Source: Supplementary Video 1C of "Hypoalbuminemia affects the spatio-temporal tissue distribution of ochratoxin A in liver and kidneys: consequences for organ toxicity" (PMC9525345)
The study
The authors use two-photon intravital imaging in anaesthetised mice to follow the mycotoxin ochratoxin A (OTA), which binds strongly to plasma albumin, in liver and kidney. They compare wild-type, heterozygous and homozygous albumin knockout mice to test how the amount of serum albumin influences where OTA goes.

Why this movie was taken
It is the liver recording from a homozygous albumin knockout mouse; companion movies show wild-type and heterozygous livers. Red is TMRE, a mitochondrial membrane potential marker given about 10 min before recording to show tissue morphology. Blue is the auto-fluorescence of OTA, injected as a 5 mg/kg bolus through a tail vein catheter about 20 s after recording starts; the first frames show basal tissue auto-fluorescence. Compartments considered in the liver are blood sinusoids, hepatocyte cytoplasm and bile canaliculi. Single panel; the clock at upper left runs from 0.0 to 130.5 min. Scale bar 50 µm.

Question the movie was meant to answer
In the liver of a mouse lacking albumin, in which compartments does the OTA signal appear, and how does it change over time?

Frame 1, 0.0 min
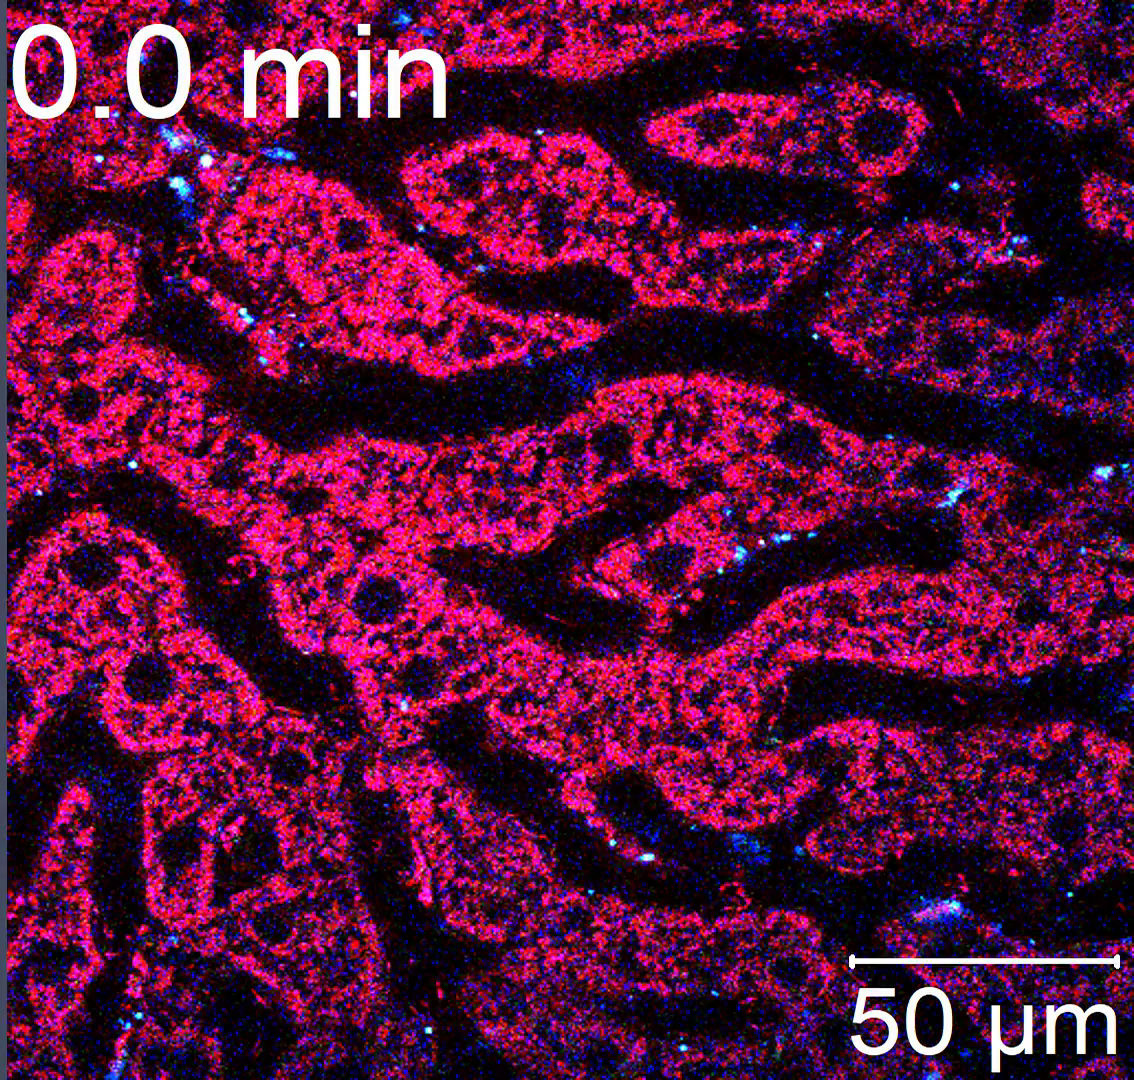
This is living liver in an albumin-knockout mouse, just before ochratoxin A (OTA) is injected. Hepatocytes form branching plates one or two cells thick, and blood flows past them in the sinusoids. Normally, solutes cross the fenestrated endothelium, enter hepatocytes through basolateral carriers (OATP and OAT families are known to carry OTA) and can be exported apically into bile canaliculi. Albumin binds nearly all plasma OTA in normal animals, leaving little free for uptake. Without it, a larger free fraction should reach hepatocytes quickly, although other plasma proteins may bind some; the movie tests this.

At baseline the hepatocytes look healthy: TMRE fills their cytoplasm in a dense granular pattern, showing polarised mitochondria, and spares the round nuclei, two of which appear in some cells. The sinusoids are open and nearly signal-free, so no toxin is detectable in blood. The faint OTA-channel signal in the hepatocytes must be endogenous, probably largely NAD(P)H. Brighter specks along sinusoid borders also predate OTA; they are probably vitamin A droplets in stellate cells or lipofuscin-like material in Kupffer cells, and should not be counted later as toxin. Canaliculi between hepatocytes are not yet distinguishable, as nothing fluorescent fills them.

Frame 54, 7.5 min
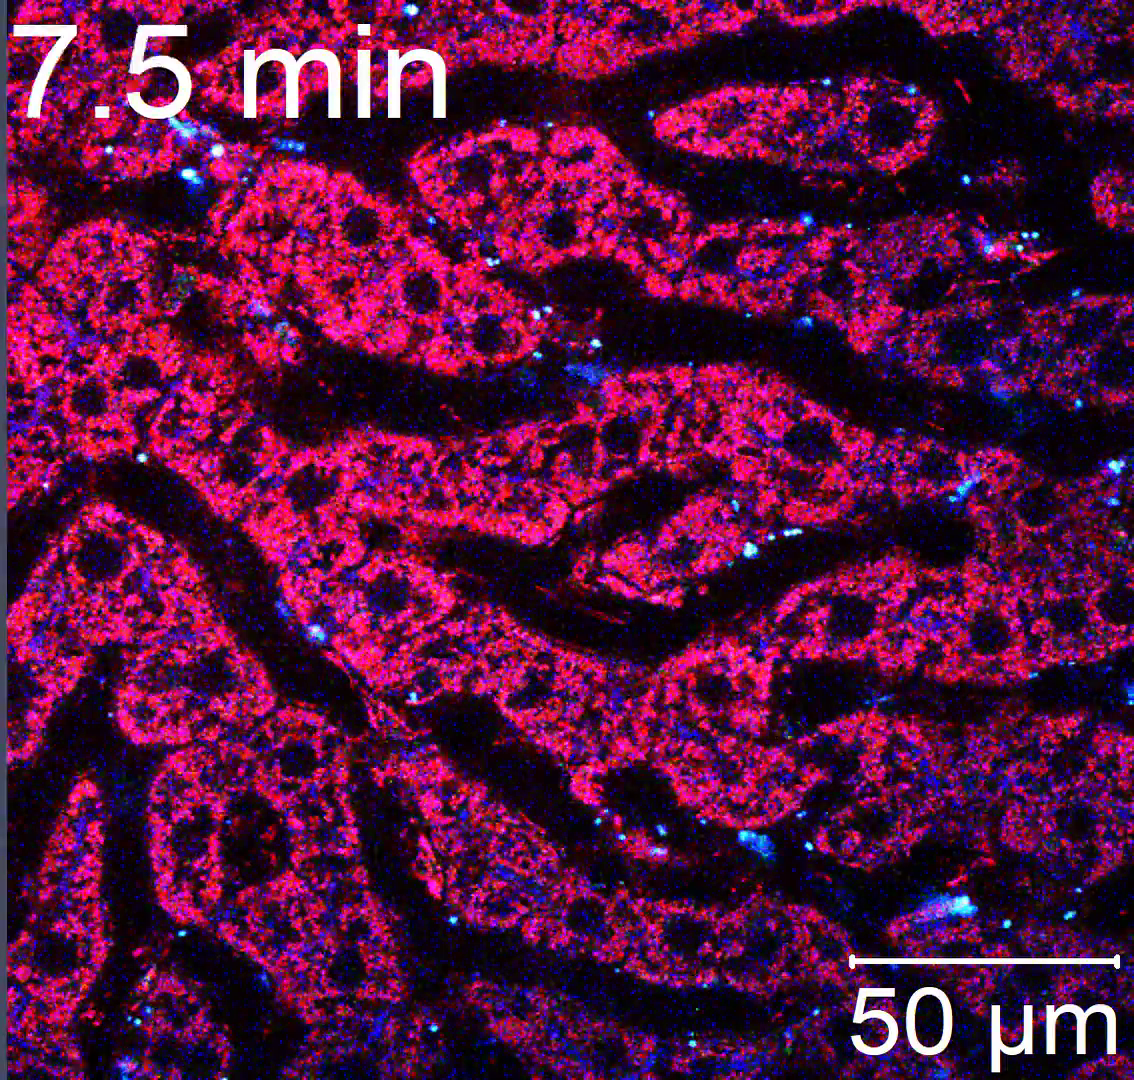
The OTA bolus passes through this liver as a brief pulse: toxin faintly and evenly fills the sinusoids at 0.6 min, has lost half its signal about 15 s later, and by 1.5–2 min the blood is almost back to its dark baseline. With no albumin to hold it in plasma, free OTA probably leaves by mixing through the body, uptake into hepatocytes and loss through the kidney; this field cannot separate these routes.

Hepatocytes gain a small OTA-channel signal between their mitochondria as the pulse arrives, and keep it after the blood has cleared, so toxin has entered the cells within about a minute, as expected of carrier-mediated uptake. Export follows quickly. From about 2–4 min, and distinctly by 4.5–7 min, short thin lines brighten inside many plates, away from the sinusoids, where neighbouring hepatocytes enclose canaliculi. None were there before injection, so they are probably canaliculi receiving OTA, cut into segments by the thin optical section. Nuclei stay dark, and TMRE remains strong, giving no sign of early mitochondrial depolarisation.

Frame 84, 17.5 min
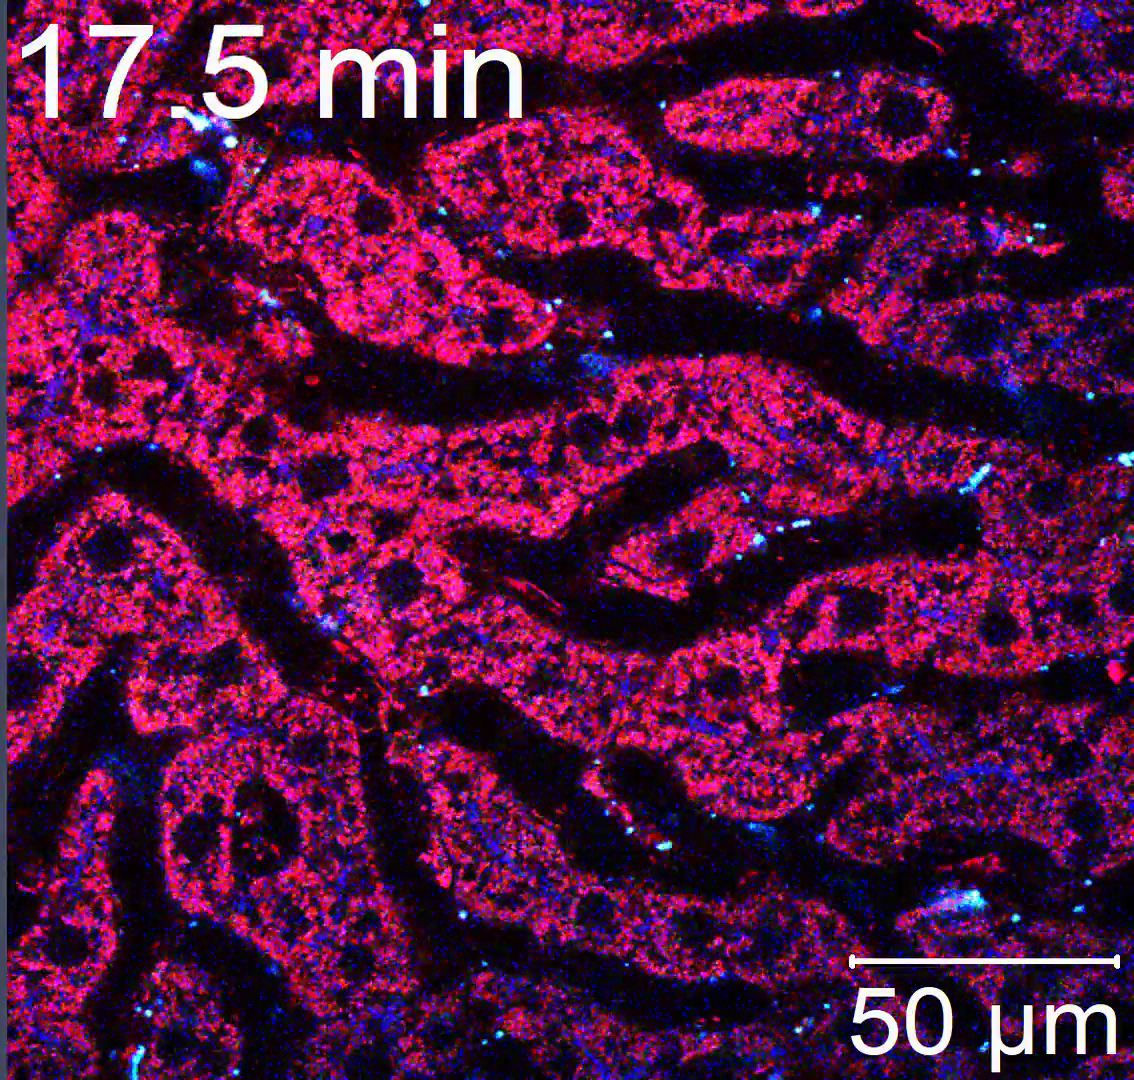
Hepatocytes are now clearly moving OTA-channel signal to where bile forms. Thin, wavy and sometimes branched lines run through the middle of many plates, away from the sinusoids, where neighbouring hepatocytes seal their apical membranes into canaliculi. Across the field these lines brighten and lengthen, covering about 1.3% of plate area at 4.5–7 min and 2.3% at 15–17.5 min. Individual lines, such as the one in the plate near the sinusoid bend, wax and wane as focus drifts by a few micrometres, but the overall rise is not a focus effect, because mitochondrial sharpness does not improve.

Apical pumps such as MRP2 and BCRP carry OTA in other systems (PMC3153260) and are likely candidates here. The sinusoids stay dark and the cytoplasm between canaliculi gains little further signal, as expected if uptake is largely over and stored OTA is being passed on. Nuclei stay dark and TMRE still fills the mitochondria. Clumps of TMRE-labelled material also become clear inside a sinusoid cut in cross-section from about 11–14 min, probably a blood or sinusoidal cell paused there.

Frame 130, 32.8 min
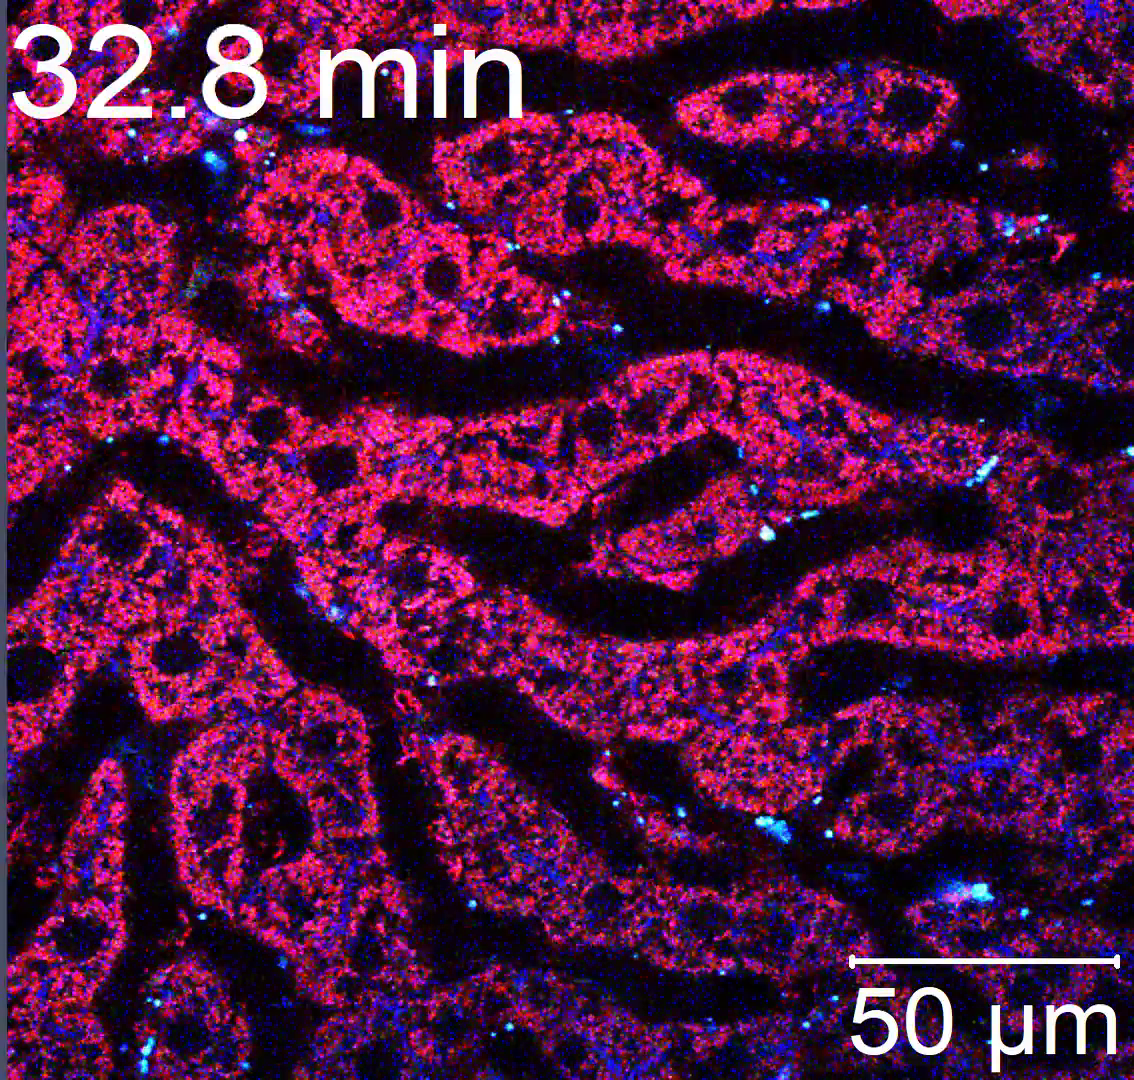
Hepatocytes go on filling their canaliculi over these 15 minutes. OTA-channel lines inside the plates, away from the sinusoids, grow from about 2.3% to 3.0% of plate area, and the brightest stand out further from the surrounding cytoplasm. The group in the plate just above the sinusoid bend is recognisable throughout, and similar short or branched segments lie in other plates at 32.8 min. They look separate probably because a thin optical section cuts a three-dimensional network.

A canalicular signal that still rises half an hour after the blood cleared means that delivery exceeds drainage. The supply probably comes from OTA already in the cytoplasm, or from blood levels too low to see, since the sinusoids stay dark. Slow movement along canaliculi would help: in mouse liver, small compounds leave them largely by diffusion (PMC8166722). The cytoplasm between canaliculi shows no clear trend. Mitochondria still hold TMRE strongly, with no visible sign of energetic injury, and TMRE-labelled material remains in the cross-cut sinusoid.

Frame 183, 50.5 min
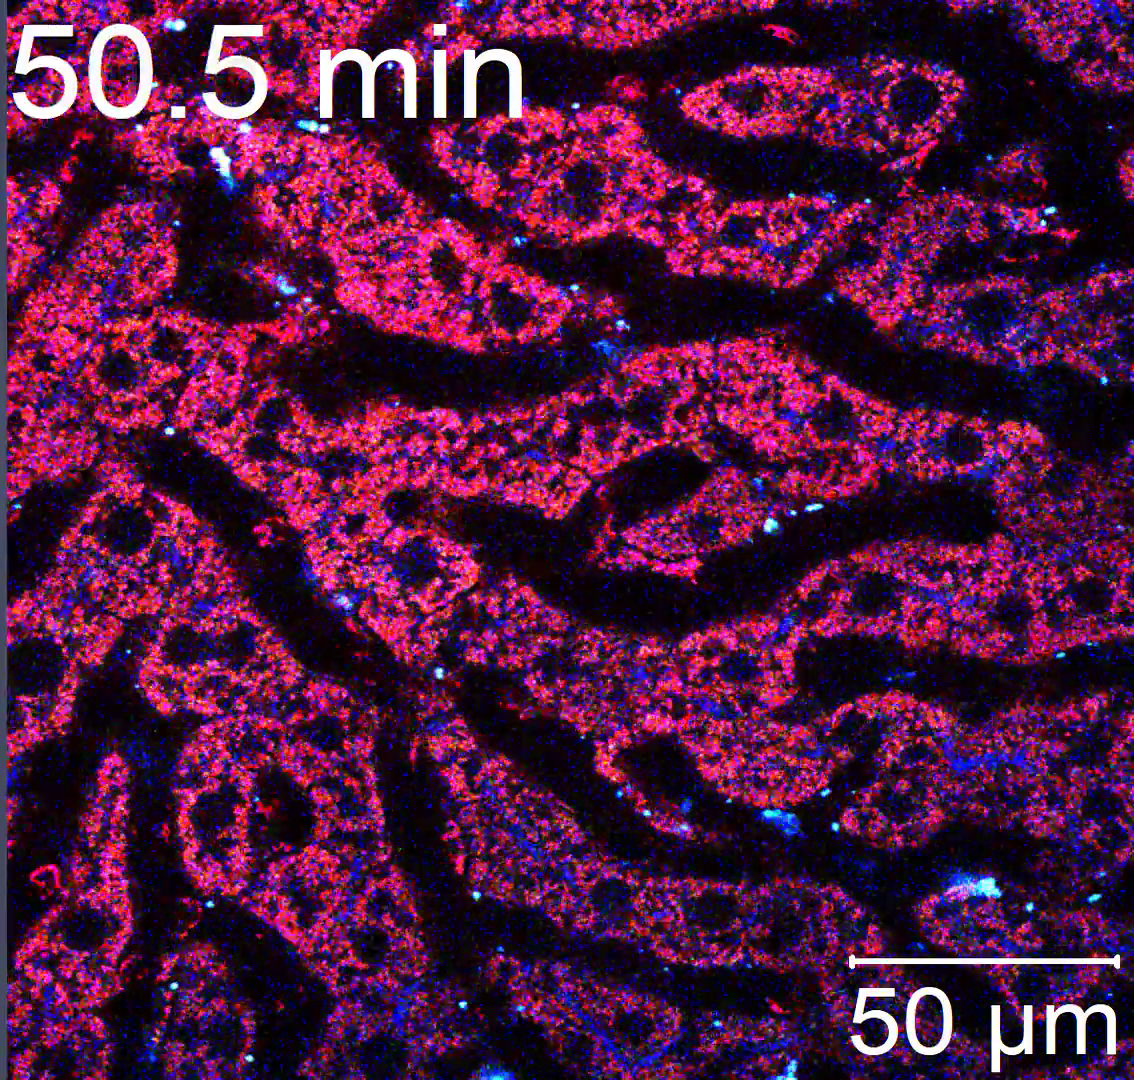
The canalicular phase reaches its plateau. OTA-channel lines inside the hepatocyte plates cover about 3.1% of plate area at 38–40 min and about 2.6% at 48–50.5 min, so delivery into bile has at best just matched drainage and may now be falling behind. The segments above the sinusoid bend persist to 47.5 min and are faint at 50.5 min, when different nuclei are in view; such local fading can be focus, but the field-wide figure is less sensitive to it. The sinusoids stay dark and the cytoplasm shows no more than a slight rise.

In the blood compartment, a small, TMRE-bright, ring-like cell comes into view beside the sinusoid bend, hinted at by 32.8–35.8 min and clear from about 38 min. It holds its place through 50.5 min, so it is lodged or attached rather than flowing past. Its diameter, about 6–7 µm, suggests a leukocyte with polarised mitochondria around an unstained nucleus, though Kupffer or endothelial cells are possible. Similar material already lay in a cross-cut sinusoid. Surgery or imaging could retain leukocytes, so OTA need not be the cause. Hepatocyte TMRE remains strong.

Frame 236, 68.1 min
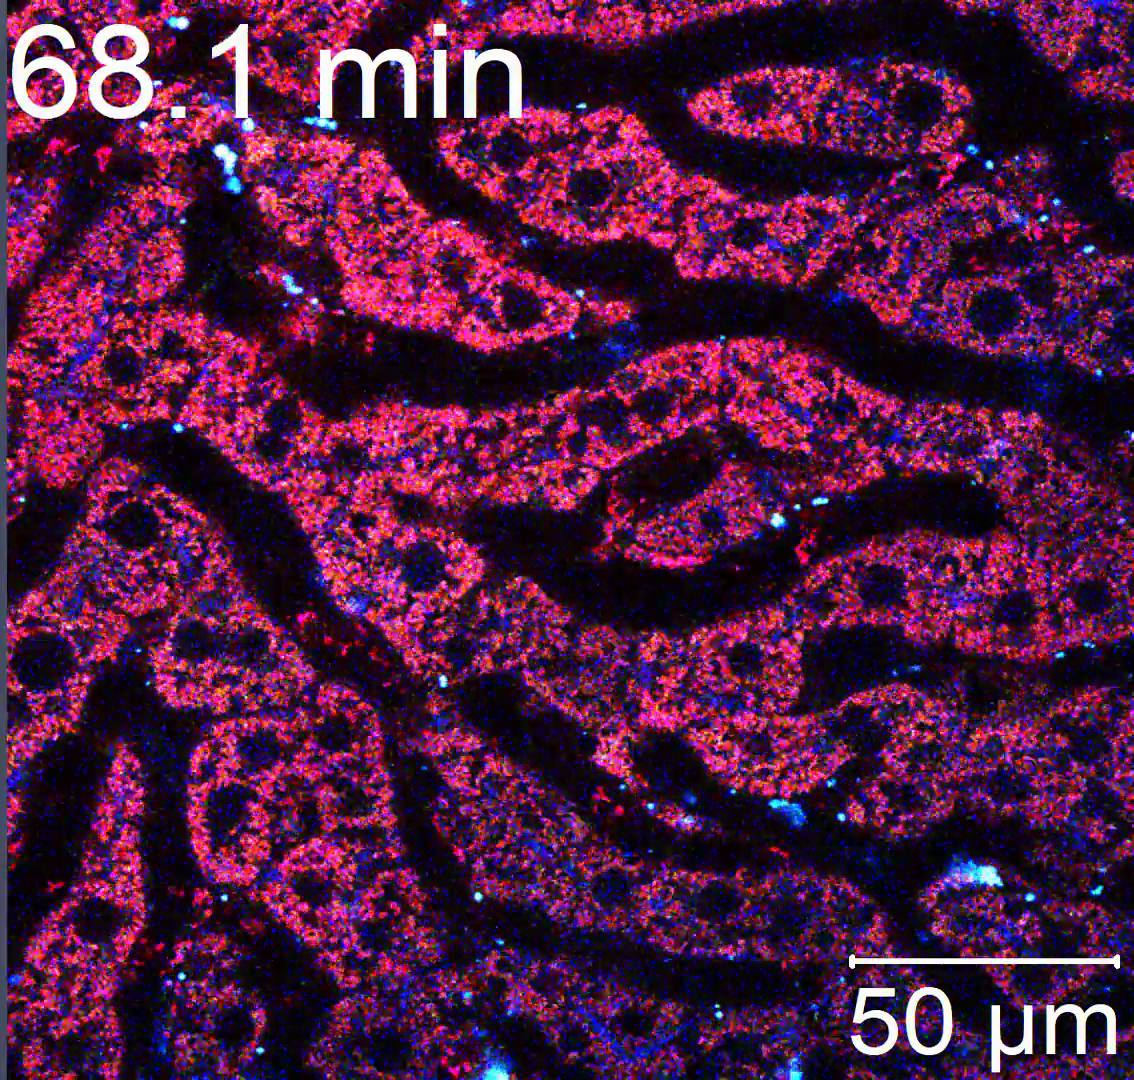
A leukocyte-like cell crawls along the sinusoid. The ring-like, TMRE-bright cell beside the bend stays put until about 62.8 min, draws into a compact, tailed shape, and then moves step by step down the vessel, covering about 17 µm between 63.1 and 65.8 min, roughly 6 µm/min. It halts there, close to a second TMRE-bright cell that had been farther along since about 53.5 min. Movement this slow inside a perfused vessel, with a change of shape, is crawling on the wall rather than transport by blood. This makes a motile leukocyte likelier than a fixed endothelial or Kupffer cell; its lobed outline would fit a neutrophil, but that is a guess. OTA, surgery and imaging are all possible causes.

Hepatocytes are now losing canalicular OTA signal: lines inside plates fall from about 2.6% of plate area at 48–50.5 min to 2.0% at 66–68 min. Mitochondria stay as sharply resolved, so focus does not explain this; drainage probably now exceeds delivery. The sinusoids remain free of visible OTA, and hepatocyte TMRE stays granular, though slightly dimmer than at the start.

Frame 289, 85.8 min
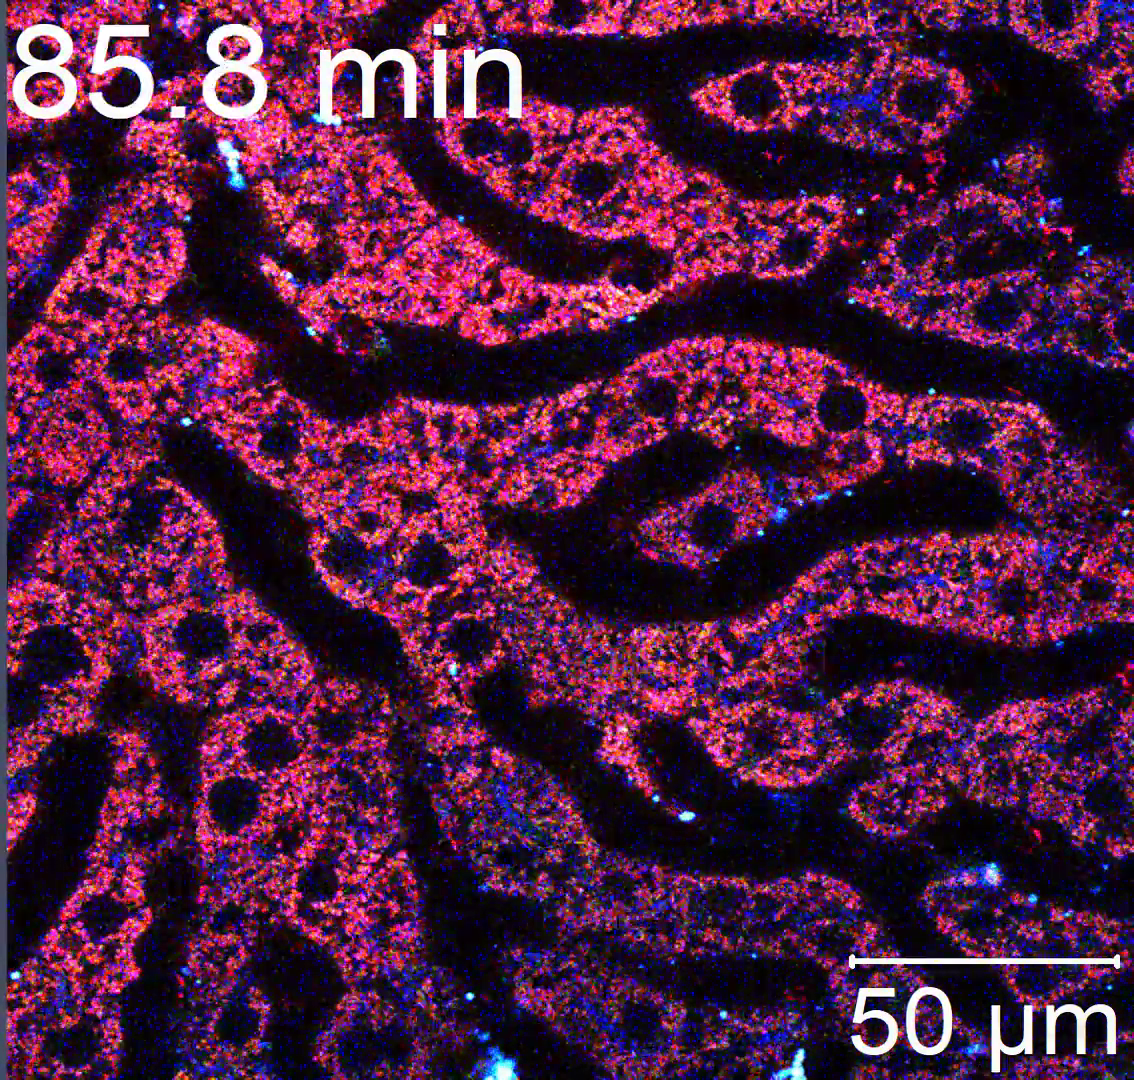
Hepatocytes keep draining their canaliculi: OTA-channel lines inside the plates shrink further, from about 2.0% of plate area at 66–68 min to 1.7% at 83.5–86 min, without any visible return of toxin to blood. The loss is slow and uneven. In the small island of hepatocytes enclosed by sinusoids, a bright patch lies between two nuclei, as expected of a canaliculus between neighbours. It had been glimpsed at about 14 min and in the 45–65 min frames, and is strongest in several frames from 71 to 86 min, with both nuclei in view. Focus therefore governs how well this canaliculus is seen, and it need not be newly filled.

The leukocyte-like cell that crawled past the sinusoid bend stays halted until 74.1 min and is gone by 77.1 min, leaving that stretch clear; it probably crawled on or detached. In another sinusoid, weakly TMRE-labelled material beside bright specks stays at the wall while changing outline. This suggests a resident Kupffer cell, perhaps with leukocytes attached. Hepatocyte TMRE remains granular, with no abrupt loss.

